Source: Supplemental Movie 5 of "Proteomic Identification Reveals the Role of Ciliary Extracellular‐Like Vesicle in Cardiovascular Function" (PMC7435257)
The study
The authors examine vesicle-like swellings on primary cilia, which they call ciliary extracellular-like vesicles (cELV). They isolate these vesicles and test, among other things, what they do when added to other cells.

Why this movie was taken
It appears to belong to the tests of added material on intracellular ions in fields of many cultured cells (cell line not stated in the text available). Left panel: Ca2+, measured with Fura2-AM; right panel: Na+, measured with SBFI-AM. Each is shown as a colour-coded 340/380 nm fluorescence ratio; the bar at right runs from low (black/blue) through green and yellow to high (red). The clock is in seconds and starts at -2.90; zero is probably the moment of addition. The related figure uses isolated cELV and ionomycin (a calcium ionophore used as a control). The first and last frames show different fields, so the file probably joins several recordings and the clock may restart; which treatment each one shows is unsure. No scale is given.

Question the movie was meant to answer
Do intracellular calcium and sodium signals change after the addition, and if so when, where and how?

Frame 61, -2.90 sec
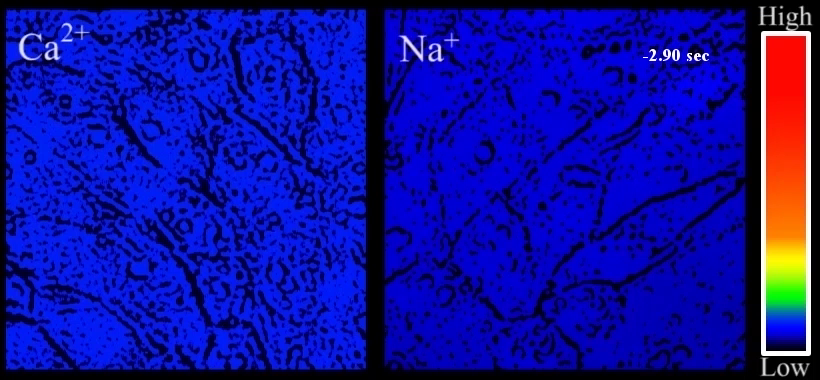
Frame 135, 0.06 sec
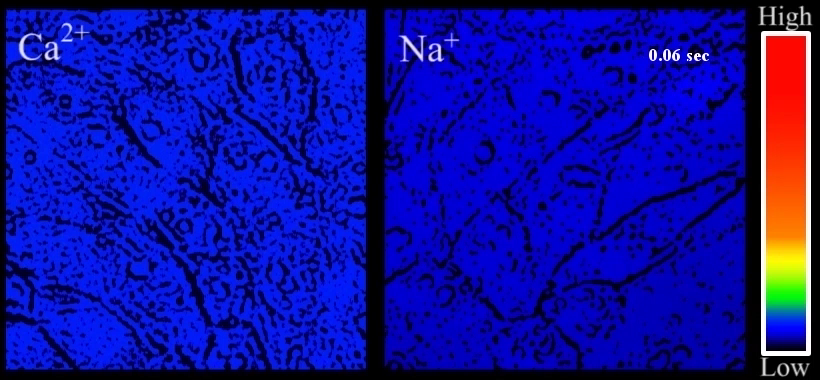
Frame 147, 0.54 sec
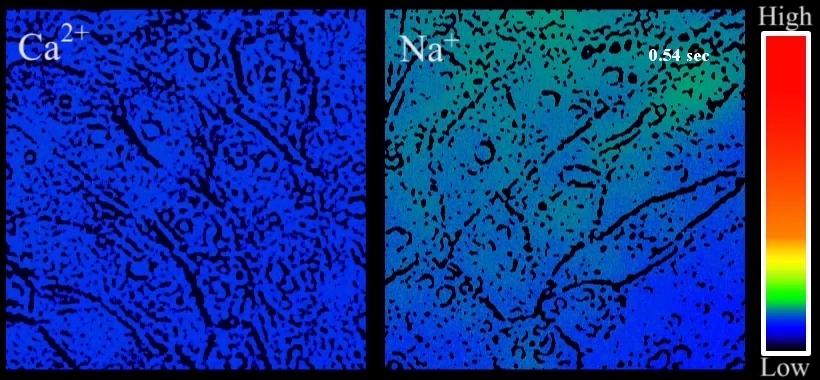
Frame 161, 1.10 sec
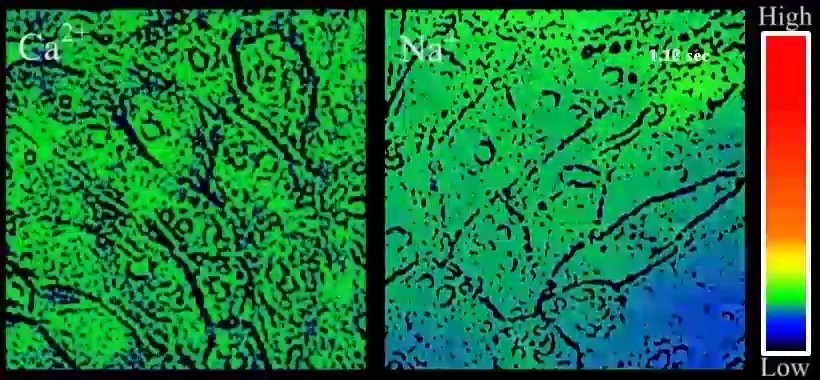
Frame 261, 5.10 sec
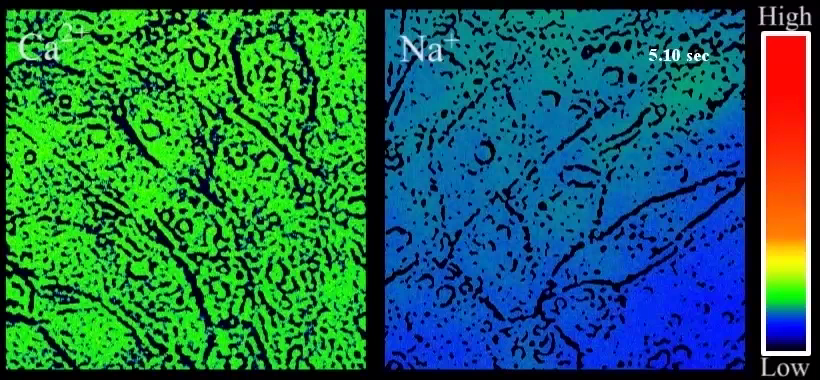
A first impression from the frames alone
Na+ reacts to cELV almost at once and peaks about a second before Ca2+. Seen: the SBFI ratio steps up by about 0.14 sec and peaks near 0.62 sec, then partly falls. The Fura2 ratio barely shifts at first, climbs from about 0.62 sec and peaks near 1.9 sec. Known: receptor-driven Ca2+ release through IP3 often takes a second or more, and added vesicles must first mix and reach the membrane. Inference: vesicle addition may open a fast cation route, with slower Ca2+ entry or release following. Fluid shear on mechanosensitive channels could do the same. The title says the two ions come from independent experiments, so the order could reflect different addition times. The early Na+ fall is also fast for bulk clearance by the Na+/K+-ATPase.

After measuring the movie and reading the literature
Sodium-before-calcium order is not established
After vesicles from cilia were added to cells, the sodium recording peaked about a second before a separate calcium recording, but both first changed in the same half-second image, and measuring both ions in one cell gave a mixed answer, so a sodium-first mechanism is not shown.

Tests that this claim needs and that cannot be run here come first: fast dual imaging, vehicle alone in monolayers, sodium-free bath and channel block. None is in the material examined. The mechanism is untested.

Vesicles isolated from cilia were added to cell layers loaded with either a calcium or a sodium dye. The first reader saw sodium react almost at once and peak about a second before calcium.

The peak difference is there, in the one cELV pair shown: sodium is highest at 0.62-1.02 s and calcium at about 1.7-2.06 s. The claim of a sodium-first start is not supported. Both panels step at the same frame, 137 (0.14 s). The calcium step is about 10% of its rise but far above baseline noise; the sodium step is 63%. The pictures refresh about twice per second, although 32 frames per second is stated. The gap is two samples.

The two panels are different preparations, and the averaged calcium trace already rises at -0.5 s, so time zero is loose. Still, those averages, six replicates each, peak at 0.5 s for sodium and 1.5 s for calcium. The gap is therefore plotted in the paper, which describes a sodium 'spike' and a 'sustained' calcium rise but no sequence.

Both ions were also recorded in one cell. That answer is mixed. In Movie 6A (one cell) calcium leaves baseline first, at 0.54 s against 0.81 s; half-rise is 0.81 s for sodium and 0.90 s for calcium; calcium has a first maximum at 0.99 s, sodium at 1.08 s, but calcium goes higher at 2.93 s, after a black frame and shifted picture. In the averages (N=6) both peak at 1 s, with sodium nearer its peak at 0.5 s (about 89% against 65%, read from the curves), while the authors' rate is higher for calcium. Fig S4a looks sodium-first but disagrees with Movie 6A by about half a second.

Specificity also matters. Ordinary vesicles give flat averages in single cells and no step in Movie 6B, against a pure flow effect there. With ionomycin, however, mean sodium peaks near 1 s and cytoplasmic calcium only near 5.5 s. An early sodium-dye rise is thus not peculiar to these vesicles.

The best reading is different response shapes from an unresolved common onset, with loose alignment adding to the apparent delay (about 65%). A small true sodium lead remains possible (about 12-15%). The visible peak gap is ordinary, already plotted, and no basis for a sodium-first cascade.

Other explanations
1. True sub-second Na+ lead through a cation route: about 15%. For: the 'against' items above. Against: same-frame onset in Movie 5A, earlier Ca2+ onset in 6A, equal peak samples in S5a. Needed and not done: Na+-free bath, channel block, fast dual imaging.
2. Non-specific early SBFI signal (addition, flow or optics): about 15%. For: with ionomycin, a Ca2+ ionophore, mean SBFI peaks at about 1 s while cytoplasmic Ca2+ plateaus only at about 5.5 s (Fig S5c), so an early SBFI rise ahead of Ca2+ is not special to cELV; field-wide synchronous steps; no vehicle trace for monolayers. Against: EV at the same dose gives flat traces, N=6 and no step in 6B, single cells only. The Na+ ratio rise is a 380 nm fall with flat 340 nm; SBFI can do this genuinely (established knowledge), so it does not decide.
3. Ca2+-sensor crosstalk into 380 nm, concurrent test only: about 5%. GFP-type sensors absorb near 402 nm without Ca2+; effect of G-GECO at 380 nm is inference. Against: with ionomycin the 380 nm fall is complete while cytoplasmic Ca2+ has hardly risen, which speaks against crosstalk as the main cause.

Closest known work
PMC7435257 (source, opened): nearest. Same experiment, peak gap plotted in Fig S3b, concurrent measurement in S4-S5; spike versus sustained described, order not claimed. What is left as new is only a possible sub-second lead, unproven.
PMC10074044 (opened, passages): Fura-2 and SBFI in parallel experiments in breast cancer cells; same dye pair and separate recordings; differs in stimulus (Na+ removal) and Ca2+ rises as Na+ falls.
PMC11939694 (opened, passages): urinary EVs reduce ionomycin-evoked Ca2+ influx and raise Na+-channel current in kidney cells; no seconds-scale Na+/Ca2+ order.
PMC8077156 (opened, word search): later ciliary-EV paper; calcium appears only in its references, so no ion timing.
PMC5972809 (abstract only): TRPC channels and reverse Na+/Ca2+ exchange in smooth muscle; a lead for the reader's route, different stimulus.
PMC5570312 (opened): used only for sensor absorption near 402 nm.
No paper on Na+ preceding Ca2+ after vesicle addition was found in searches 20-22, 27 and 28; openly licensed titles and abstracts only.

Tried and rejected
Onset difference in Movie 5A: none at this sampling. Delivery wave: not seen. Ionomycin in Movie 5B as an order control: both panels step at the same frame and saturate by about 1.1 s, peak order not testable. Ionomycin in Movie 6C: the Na+ panel starts high on the map with no clean baseline; Na+ drifts from 0.85 to 0.90 by 2.4 s, Ca2+ from about 0.28 to 0.57 by 3.1 s; suggestive of slower Ca2+ but not used for timing. Fixed-mask Na+ measure after 1.26 s in 6A: dropped because the picture shifts after a black frame, redone with a per-frame mask. My first draft called the concurrent data decisive and the order an artefact; measures 35, 37 and 38 do not allow that, so it was withdrawn. SBFI artefact search: nothing useful. No other movies opened: the legends read name Ca2+/Na+ imaging only in Movies 5 and 6.

